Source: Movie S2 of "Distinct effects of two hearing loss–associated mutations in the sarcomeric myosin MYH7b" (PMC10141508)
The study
The authors make recombinant human MYH7b carrying either a motor domain mutation (D515N) or a rod domain mutation (R1651Q), both found in siblings with hereditary hearing loss, and test how each affects the protein.

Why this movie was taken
It is an in vitro motility assay with purified proteins, no cells. Myosin S1 (the motor fragment, made in mouse C2C12 cells and carrying their light chains) is held on a coated coverslip in a flow cell; it is not visible. Actin filaments labelled with rhodamine-phalloidin appear white on black. The buffer contains 3 mM ATP; 25 °C. Single panel, fluorescence microscope, 100x oil objective, one frame per second for 30 s; printed clock 0 to 30 s; playback 7x. Scale bar 10 µm. A companion film shows the other S1 version (wild type or D515N).

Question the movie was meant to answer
How do actin filaments behave on a surface of this myosin, and if they move, how fast?

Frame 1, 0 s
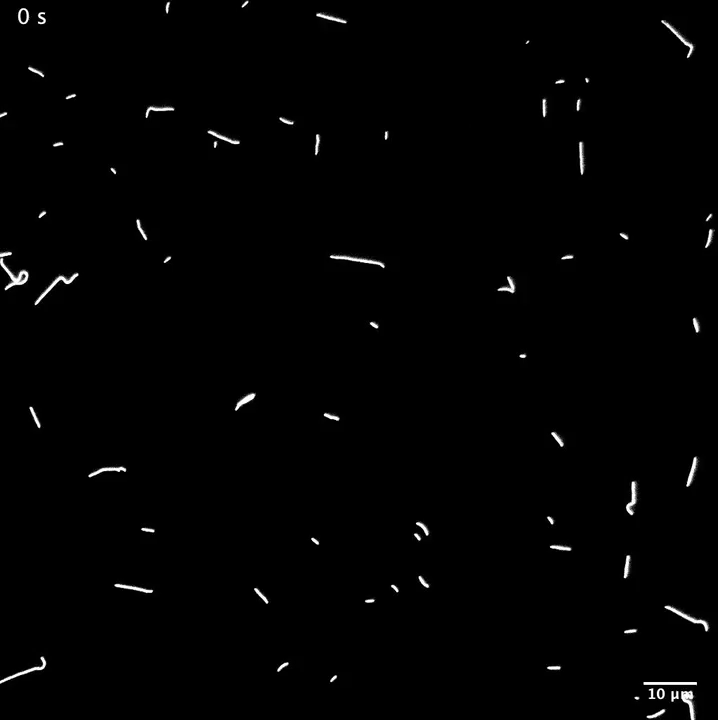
The system is a stripped-down muscle motor: MYH7b S1 heads, fixed to the coverslip and unseen, holding actin filaments that rhodamine-phalloidin stabilises and makes visible. In the myosin cycle known from other work, ATP releases a head from actin and is hydrolysed to cock the lever arm. The head then rebinds, and phosphate release accompanies a stroke of several nanometres. ADP release and a new ATP free the head again. Because the heads are anchored, their strokes should push each filament lengthwise, pointed end leading. Gliding speed is usually set by how quickly attached heads let go, so a motor domain mutation such as D515N could change it; the rod mutation R1651Q cannot be tested here, as S1 lacks the rod.

At 0 s, several dozen actin filaments lie scattered in all directions, from about 1 to 10 µm long and in sharp focus along their length, as expected if heads hold them flat against the surface. Most are nearly straight, but some hook, kink or loop within a micrometre or two, tighter than heat alone readily bends actin. Those filaments are probably pinned at several points, or were pushed against a held tip. One frame cannot show whether the motors are cycling.

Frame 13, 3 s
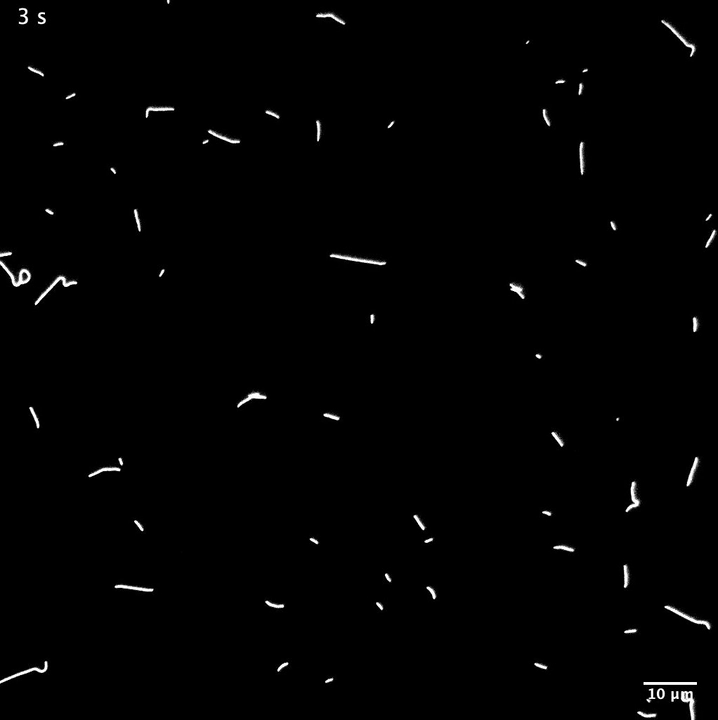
The surface-bound MYH7b heads are cycling: filaments glide lengthwise, answering what one frame could not. Most of the movers shift about 2 to 3 µm in 3 s (median about 0.7 µm/s), in small steps each second. Neighbouring filaments travel in different, even opposite, directions, so each follows its own polarity rather than buffer flow. The shortest also swivel as they travel, probably because so few heads hold them that the front can swing before the next head catches it.

About as many filaments stay put, including several short ones. Some longer filaments keep one straight stretch fixed while their hooked or kinked end swings and refolds, supporting the earlier idea of pinning: something holds most of the filament while motor strokes or heat bend the free part. Heads that cannot detach are a common cause in such assays. An earlier MYH7b S1 assay spun inactive heads out beforehand [PMC9800208], so a few stuck heads or bare surface contacts are both possible here, and neither can be attributed to D515N. One thick filament lengthens at one end; since phalloidin-actin should not grow this fast, two overlapping filaments are probably sliding apart.

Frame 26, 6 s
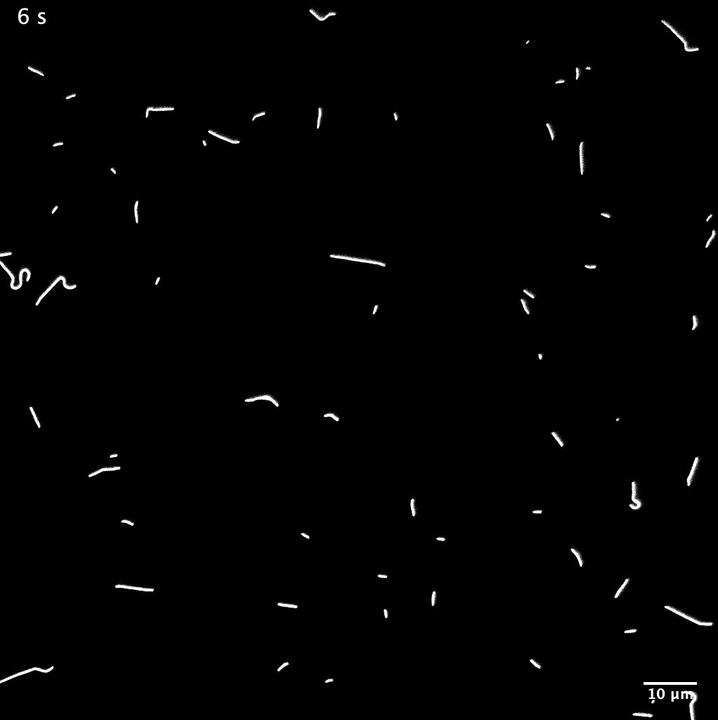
The MYH7b heads keep cycling at an unchanged pace: most mobile filaments advance about 2 to 3 µm in 3 s, again with a median near 0.7 µm/s and no sign that ATP is running low. A filament about 4 µm long toward the lower right bends its front through a sharp turn, then its rear follows round the same curve. Heads behind the front probably guide the tail along that track, while the tip is free to swing between catches.

One thick clump right of centre first becomes T-shaped, then parts into two short filaments that lie apart by 6 s. A T has three ends, which one unbranched filament cannot have, so two overlapping filaments separated and nothing was severed.

Several of the longest filaments remain fixed, perhaps because more length meets more stuck heads, though some short ones are held too. At the edge, a pinned filament's loop opens into an S while its straight base stays put, so its free part is still being moved, by motors or by heat.

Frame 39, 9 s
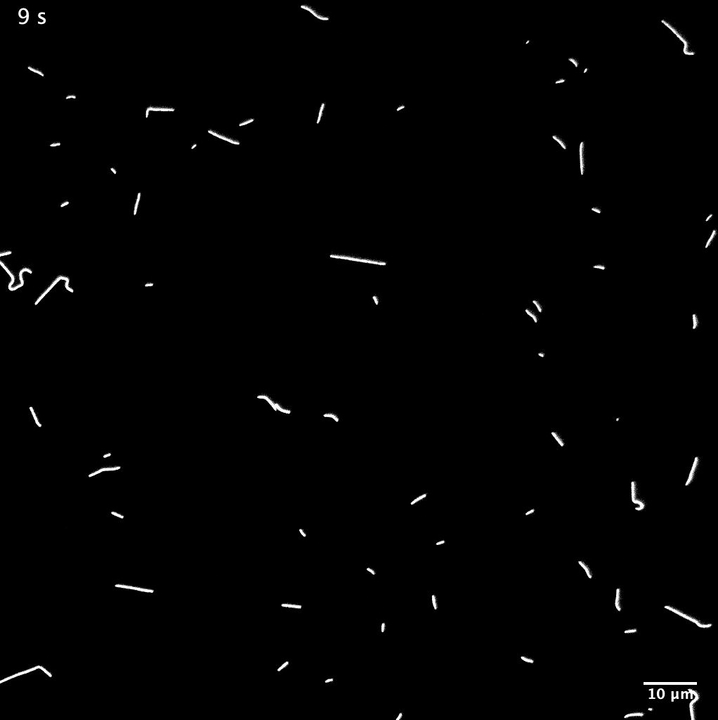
The MYH7b heads now steer as well as push. A roughly 3 µm filament near the centre and a 4 µm one toward the lower edge each arc over the first two seconds, then straighten on a new heading. The front turns first and the rear follows, which fits a free tip being caught at a new angle by the next head. Mobile filaments still advance about 2 to 3 µm in 3 s, so the drive is steady.

The thick filament left of centre shifts about 2 µm and now shows a jog midway, probably where two overlapping filaments slide along together. Two adjacent short filaments also glide side by side, presumably sharing polarity.

The longest straight filament and several short ones have not moved, so their restraint lasts seconds, far longer than a normal head stays bound with ample ATP. At the lower-left edge, a pinned filament's hooked end swings sharply in the last second while its base holds; either motor strokes or heat acting on a released end could do this.

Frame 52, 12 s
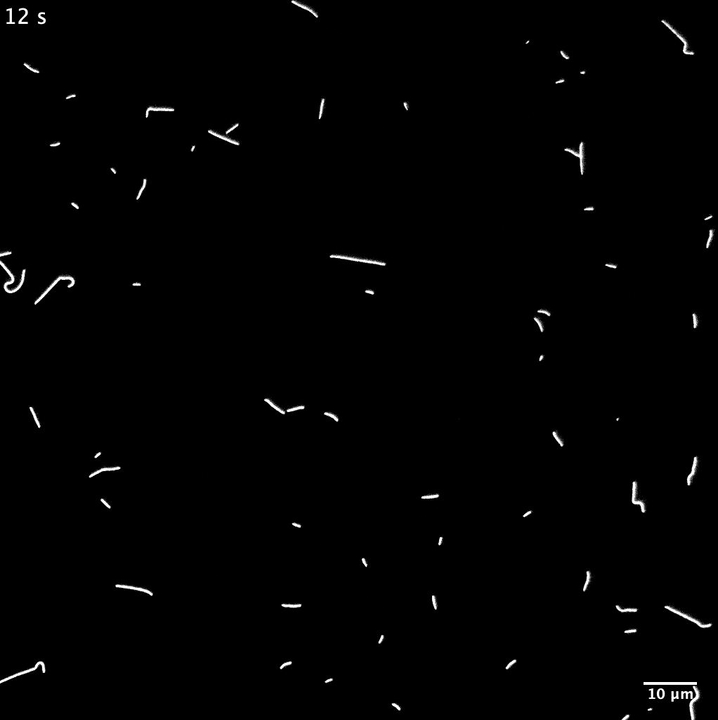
The MYH7b heads keep up their steady drive, about 2 to 3 µm in 3 s for most mobile filaments, and now carry filaments into one another. Near the upper right, a gliding 3 µm filament runs its tip onto a stationary upright one, and another reaches a fixed filament at upper left. Neither target visibly shifts, so both are held firmly; whether the arrivals stop or cross is still unclear.

Left of centre, the jogged filament parts into two, the front piece pulling clear. The pieces together measure about 7 µm, against about 4 µm for the thick filament at 0 s, while their summed rhodamine-phalloidin signal is unchanged. Two overlapping filaments have therefore slid apart, and nothing broke.

Toward the lower right, a 4 µm filament turns almost a right angle and its rear follows the same corner, again fitting guidance by heads behind a searching tip. The neighbouring pair begins to splay, so any shared polarity did not lock their paths.

The pinned filaments keep their bases while free ends recoil into tighter or different hooks, showing lasting local restraint rather than general motor arrest.

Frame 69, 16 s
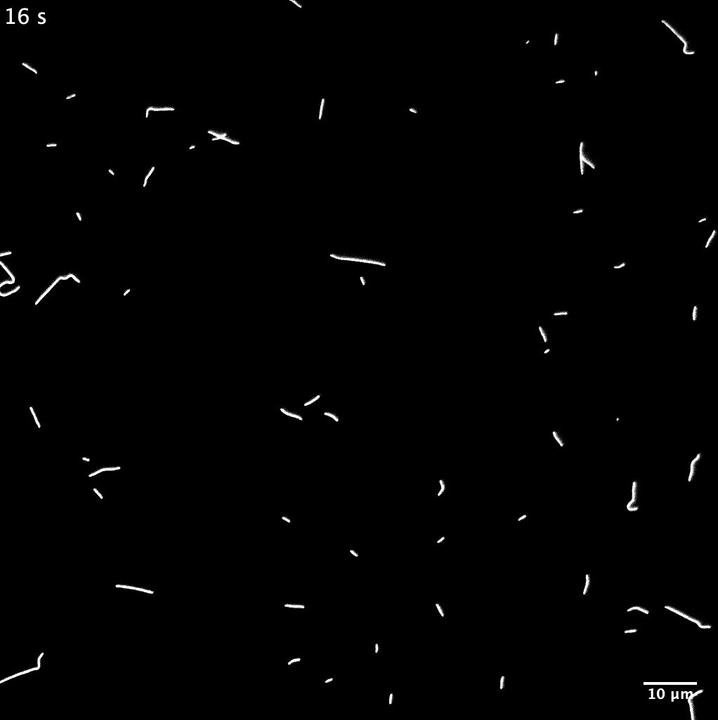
The MYH7b heads carry filaments across obstacles, which answers the question left at 12 s. Near the upper right, the arriving filament passes over or under the fixed upright one and emerges on the far side. At upper left, the other arrival slides onto its target and now lies across it. Neither target shifts, so the crossing filament is probably pulled along by heads on either side of it.

Most mobile filaments advance about 2 to 4 µm in 4 s, so the drive is steady. Some long-held filaments now join them: two near the right edge and one about 2.5 µm long toward the lower edge, hardly moving until about 12 s, have each slid about 1.5 to 2.5 µm. Restraint can therefore let go, as a slowly detaching head would.

The two pieces left of centre move at similar speeds but on diverging headings, as independently driven filaments should. A 3 µm filament in the lower centre curls its front through about a right angle, again tip first.

One short filament there swings back and forth without travelling, probably tethered at a single point and turned by heat. At lower left, the pinned filament's hook springs open in the last second while its base holds, consistent with a temporary attachment at its end letting go.

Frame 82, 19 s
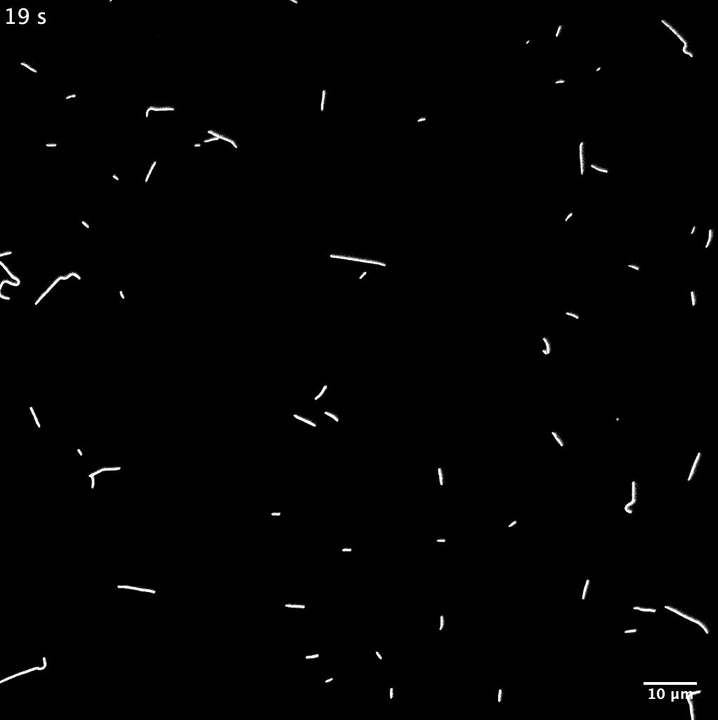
The MYH7b heads finish carrying one filament past an obstacle: near the upper right, the crossing filament pulls fully clear by 18 s while the fixed upright one stays put. They therefore only crossed, with no lasting link. At upper left, the arrival has slid off to one side of its target, whose far end now bends.

Among three neighbours near the centre, two advance about 2.3 to 3 µm in 3 s and one barely moves. Motors evidently work within micrometres of it, so the restraint acts on individual filaments rather than a large dead patch, perhaps through one stuck head or surface contact. About half of the mobile filaments keep this pace and the rest are slower, some of them only just released, so the drive is steady while the drag differs between filaments.

Two gliders meet new obstacles: one at left runs its front onto a fixed filament's end, and one right of centre curls onto a filament about 1 µm long that had been wriggling nearly in place. The lower-centre short filament still turns in place, supporting a single tether. At lower left, the pinned filament's free end hooks again, so its opening was reversible.

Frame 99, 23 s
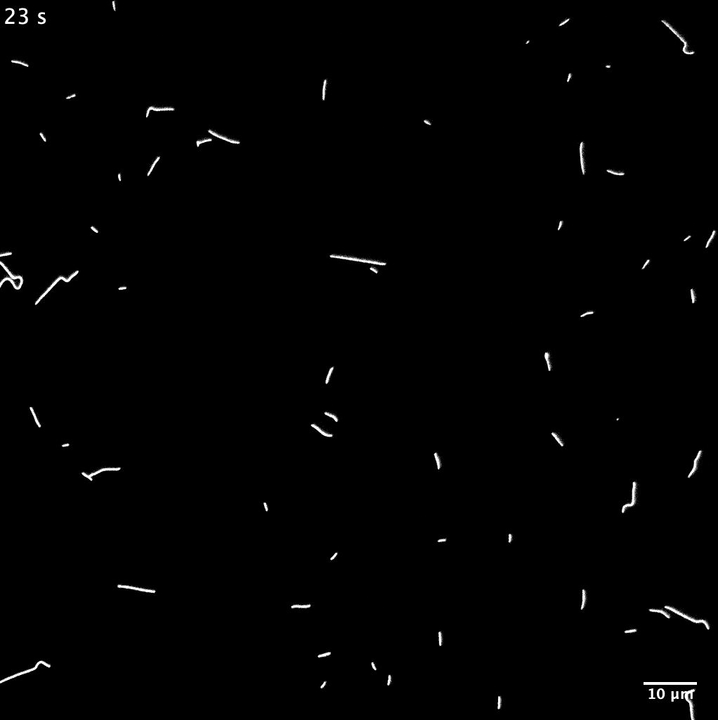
The MYH7b heads still pull steadily, but the load varies between filaments: most mobile ones advance about 2 to 4 µm in 4 s, while a nearly 4 µm filament in the lower centre manages only about 1 µm. That filament glided until about 6 s and has only crept since. ATP should be shared by all, so local drag, such as a slowly detaching head, probably explains the laggard better than fading fuel.

In the central trio, one glider draws alongside the held filament and curves its front past it, leaving it in place, again pointing to individual restraint. Toward the lower right, a 4 µm filament runs its tip against a long fixed one and bends downward there. At upper left, the arrival leaves its target and meets a short filament.

Right of centre, the curl straightens. Its rear end is thickened and the joint signal is still that of both filaments, so the 1 µm filament it met lies under its rear, having shifted little, while the longer one is driven over it.

Pinned ends keep refolding; the lower-left hook reopens, while its base stays fixed.

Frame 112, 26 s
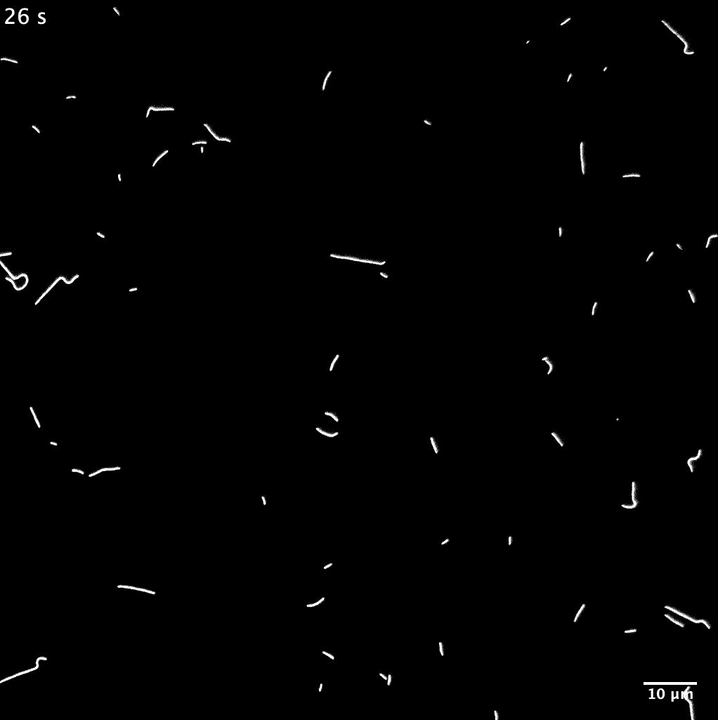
The MYH7b heads now carry off one of the longer held filaments. At upper left, the 6 to 7 µm filament that had not moved since 0 s swings one end outward at 25 s and starts to slide after it, about 1 µm by 26 s. Its restraint has let go at last, and heads beneath it could then pull. About half of the mobile filaments still advance 2 to 3 µm in 3 s, so neither motors nor ATP look exhausted. The lower-centre laggard also moves about 3 µm, so its drag, though it lasted some 17 s, was temporary, like a slow head letting go.

Toward the lower right, the filament that hit the long fixed one is deflected and slides alongside it, so a filament can be guided as well as crossed. A short filament also glides past the longest stationary one, again placing working heads beside a restrained filament. At left, the glider that had run onto a fixed filament's end at 19 s separates from it again, both keeping their lengths.

Near the right edge, a restrained filament folds as its rear draws toward its still front end. Heads pushing it against a held leading region would buckle it this way; heat may contribute. In the central pair, the curving filament advances only about 1 µm and has not cleared its held neighbour.

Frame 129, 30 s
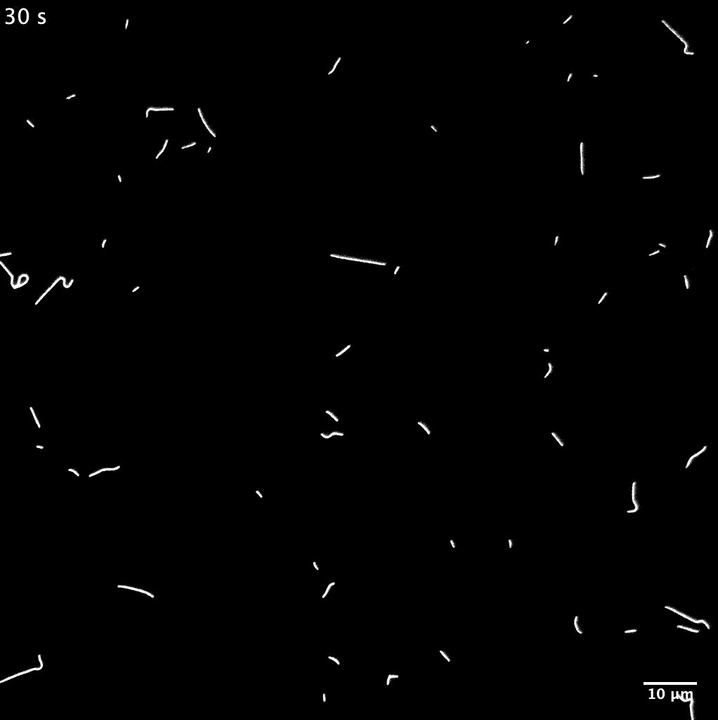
The MYH7b heads still show no clear loss of drive in the final seconds: about half of the mobile filaments advance 2.5 to 4 µm in 4 s, and the newly released 6 µm filament at upper left slides about 3 µm, as fast as shorter ones. Across the film, filaments in motion glide at about 0.7 µm/s, mostly 0.5 to 0.85. This shows that the S1 works, but a mutation effect cannot be judged from this film alone. The short lower-centre filament that had turned in place for many seconds also slides off, about 2 µm, so a tether of that kind can let go.

Right of centre, the hook parts at its bend into a piece about 1 µm long and a curved one of about 3.3 µm. These match the two filaments that met there at 17 s, so they have slid apart again and motor strain snapped nothing.

In the central pair, the curving filament advances only about 1 µm and becomes wavy, probably because heads push its rear against resistance nearer the front. Near the right edge, the folded filament swings its front onto a new heading and straightens with its rear still advanced; the held front has probably let go, so the buckle ended in forward sliding. Toward the lower right, the deflected glider slides on while its neighbour stays fixed, so contact guided it without lasting capture.

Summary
The motor is reduced to two parts: anchored, unseen MYH7b S1 heads and phalloidin-stabilised actin. From 0 to 30 s the heads cycled with ATP and slid filaments lengthwise, each on its own heading. The front searched and turned, and the rear followed the same bend (clear at 3–6, 9 and 12 s). Filaments could pass one another without linking: one crossed a fixed filament at 12–18 s, and another was deflected along one at 23–30 s. Three thick or bent shapes that might look like breaking filaments (right of centre at 3–6 s and 17–28 s, left of centre at 0–12 s) were two overlapping filaments sliding apart.

Nearly half of the filaments were held at the start, especially longer ones, often with a free end that kept refolding. Roughly a third of those moved later. The clearest is the 6 to 7 µm filament at upper left, fixed until 24 s, which then slid away at full speed. Motor speed showed no clear decline.

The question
The movie clearly shows that this S1 moves actin. Filaments in motion averaged 0.68 ± 0.12 µm/s (mean ± SD over 41 filaments, pauses left out). The fastest sustained run, the crossing glider, held about 0.9 µm/s.

The companion film, labelled wild type, gives 0.63 ± 0.07 µm/s over 57 filaments by the same measure, close to the 0.60 ± 0.06 µm/s reported earlier for wild-type human MYH7b S1 [PMC9800208]. If the labels are right, D515N does not slow gliding and may speed it slightly. One field each cannot settle a difference this small; independent preparations are needed.

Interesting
1. Filaments are held far more here than in the companion: about 37% of tracked time against 13%, and 26 filaments against 5 over the first 5 s. This could reflect D515N, more inactive heads, or a different surface; one film of each cannot tell. Test: compare held fractions over several preparations, checking that inactive heads are removed equally.

2. Filaments switch between held and gliding. Several near the left and right edges rest at first and move later; a nearly 4 µm filament in the lower centre creeps from 6 to 23 s, then resumes. Slowly releasing heads are one possible cause. The switching is certain, the cause is not. Test: track pause durations at several ATP levels and head densities.

3. Here 12 of 14 filaments longer than about 5 µm never glided steadily, while most of 4 µm or less did. In the companion 11 of 14 such long filaments moved, so length alone does not stop a filament. More length may simply meet more holding points where these are common. Test: plot mobile fraction against length, with and without blocking stuck heads with unlabelled actin.

4. Pinned filaments repeatedly hook and reopen (lower left and left edge, 0–30 s). The bending is certain; whether motors or heat drive it is not. Test: compare ends with and without ATP, using polarity-marked actin.

